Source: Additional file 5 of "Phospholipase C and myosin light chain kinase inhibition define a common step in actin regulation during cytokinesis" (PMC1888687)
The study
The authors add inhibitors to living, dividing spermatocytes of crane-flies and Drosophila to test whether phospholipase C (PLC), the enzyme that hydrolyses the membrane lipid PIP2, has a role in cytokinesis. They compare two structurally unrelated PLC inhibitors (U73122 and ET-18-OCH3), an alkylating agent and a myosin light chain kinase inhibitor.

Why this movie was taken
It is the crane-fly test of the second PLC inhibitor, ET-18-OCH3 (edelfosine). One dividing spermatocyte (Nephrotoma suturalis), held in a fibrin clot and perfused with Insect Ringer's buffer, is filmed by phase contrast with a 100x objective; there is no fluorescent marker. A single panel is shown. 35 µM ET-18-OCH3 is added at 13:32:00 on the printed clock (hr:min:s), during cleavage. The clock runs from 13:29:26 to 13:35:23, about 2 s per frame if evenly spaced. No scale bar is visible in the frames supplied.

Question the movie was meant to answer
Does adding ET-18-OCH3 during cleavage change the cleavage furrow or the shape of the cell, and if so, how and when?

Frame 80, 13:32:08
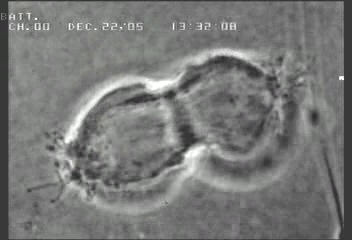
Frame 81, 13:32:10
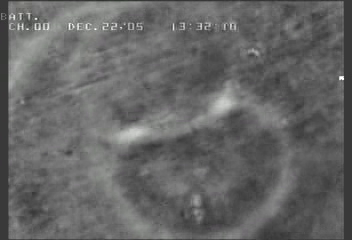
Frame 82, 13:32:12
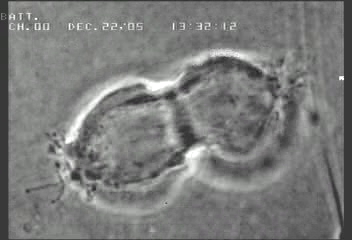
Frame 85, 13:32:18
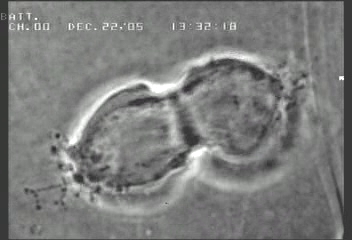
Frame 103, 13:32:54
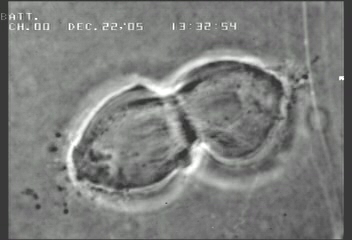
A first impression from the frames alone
Thin polar projections appear to turn into beaded strings and then separate beads, beginning before the furrow opens. Seen: before the drug, this pole carries a thin smooth process and there are curved smooth filaments nearby (frames 1-75). Soon after drug arrival a thin strand carries a bead (frames 80-82), then beaded chains appear (frames 85-91), then arcs of separate dots (frames 96-103). Scattered dots remain outside as the pole withdraws (frames 113-177). Established: membrane tubes can pearl into beads when amphiphiles insert into the membrane, when tension rises or when internal actin support is lost. Inference: this may be an early membrane or actin effect of the lipid-like drug, about a minute before regression. That would bear on whether PLC inhibition or direct membrane action is responsible. Focus changes at frames 76-82 are a serious confounder.

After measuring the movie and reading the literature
Threads at the cell's end become beads
In one dividing insect cell, smooth threads outside one end gave way to strings of beads and then loose dots after a lipid-like drug was added, but a focus shift hides when this began, and nothing here shows that the drug caused it.

What is missing comes first. There is one ET-18-OCH3 crane-fly cell, no vehicle movie, no fixed focus and no membrane or actin label. The cause cannot be tested here.

A dividing crane-fly spermatocyte has thin processes at its poles. Before the drug, two curved, mostly smooth filaments lie outside the left pole, with a short process. After ET-18-OCH3 the same area holds a chain of four or five beads and a second beaded strand, then scattered dots that stay put while the pole draws back. The first reader saw something real: two strands, one of two poles, one cell.

The time-course is not secure. A bead-like body on a clot fibre serves as a focus gauge. It reads about +60 until frame 75, about -60 at frames 80, 82 and 84, and about -25 at 83 and 85. The second strand is smooth in 80, 82 and 84 and beaded in 83 and 85, and the chain comes and nearly goes with it. That step is a change of focal plane, and beads could have been in that plane before the drug.

Some things suggest a true change. Between 83 and 85, at nearly equal focus, the chain shortens and its beads look rounder. By 103-110 the links are faint. Near the first focus again (141-177), the smooth filaments are gone and a few dots remain. Other results go against it. Elongated dark area did not fall at once (157-311 px before, 119-257 px at frames 80-103), and when it fell later total dark area fell too. Peak counts along the strands showed no difference. One filament was already shrinking into an end bead before the drug.

Of four other movies opened, none shows the sequence and two have comparable threads. The untreated cell (S1) shows knobs and double swellings, without break-up. The NEM cell (S7) shows no clear chains. S3 and S6 cannot test it.

Beads are visible about 75 s before the furrow opens, but when they formed is unknown.

Figures 3 and 6 and the passages read do not mention the threads. The nearest opened paper reports tension-driven pearling of tubes and retraction fibres; only the setting is new.

Verdict: true beading or fragmentation is somewhat likely (about 0.6), its onset unreadable, a drug effect unproven (about 0.3). Fixed-focus films of vehicle, ET-18-OCH3 and an inactive lipid would decide.

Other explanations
1. Focus only: beaded processes already lay in another plane. For: gauge and appearance switch together at 80-85; no pre-drug image of that plane; no immediate fall in elongated area. Against: later loss of links and of smooth filaments near the original plane. About 0.35.
2. Ordinary retraction and shedding of thin processes. For: pre-drug end-bead retraction; knobs and double swellings in the untreated cell. Against: threads in S1 did not become dot chains in the frames viewed over about 16 min of clock time (1 cell). About 0.3.
3. Direct membrane insertion of ET-18-OCH3 causing pearling. For: lipid-like drug, beads seen before furrow opening, known physics of tubes. Against: no control, one cell, onset unreadable. About 0.2.
4. PLC or actin effect. For: F-actin redistributes in fixed drugged cells. Against: it accumulates at the poles, threads not assessed. About 0.1.
5. Perfusion shock or clot debris. For: defocus at 76-79, 81, 104-105, 111-112 is consistent with disturbance; some outer dots may be debris. Against: NEM perfusion gave no clear chains in 1 cell; strands reach the cell edge. About 0.05.

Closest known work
Nearest opened: PMC9950420: an abrupt rise in membrane tension pearls tubes and starts migrasome swellings on retraction fibres. Same: beads along thin cell-derived threads. Differs: migrating mammalian cells and model membranes, no drug, no cytokinesis.
PMC7018976 (opened): theory of beaded membrane nanotubes from local composition and tension; its list cites amphiphile-induced tubular budding (Kralj-Iglic 2005, not opened). Same: shape change and a plausible lipid route. Differs: modelling.
PMC8448080 (not opened, abstract): protrusions shed vesicles. PMC10397319 (not opened, abstract): PI(4,5)P2 recruits Rab35 at migrasome sites; that PLC block would raise PIP2 is inference.
Left as new: only the setting, polar threads of a dividing crane-fly spermatocyte around ET-18-OCH3 addition, in one cell. No report of that was found, in title and abstract searches of openly licensed papers only.

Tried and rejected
Splice or clock error at 80-85: rejected, 2 s per frame. Focus gauge at the wrong row and off-centre: replaced by a searched bubble contrast. Peak counts along traced strands: no difference between strands seen as smooth and as beaded; too coarse, so no evidence for beading. Elongated-area test: no immediate fall after drug. Conversion at the opposite tuft: not supported. Compression: frame 84 is blocky, so its smooth look is weaker evidence than frames 80 and 82.

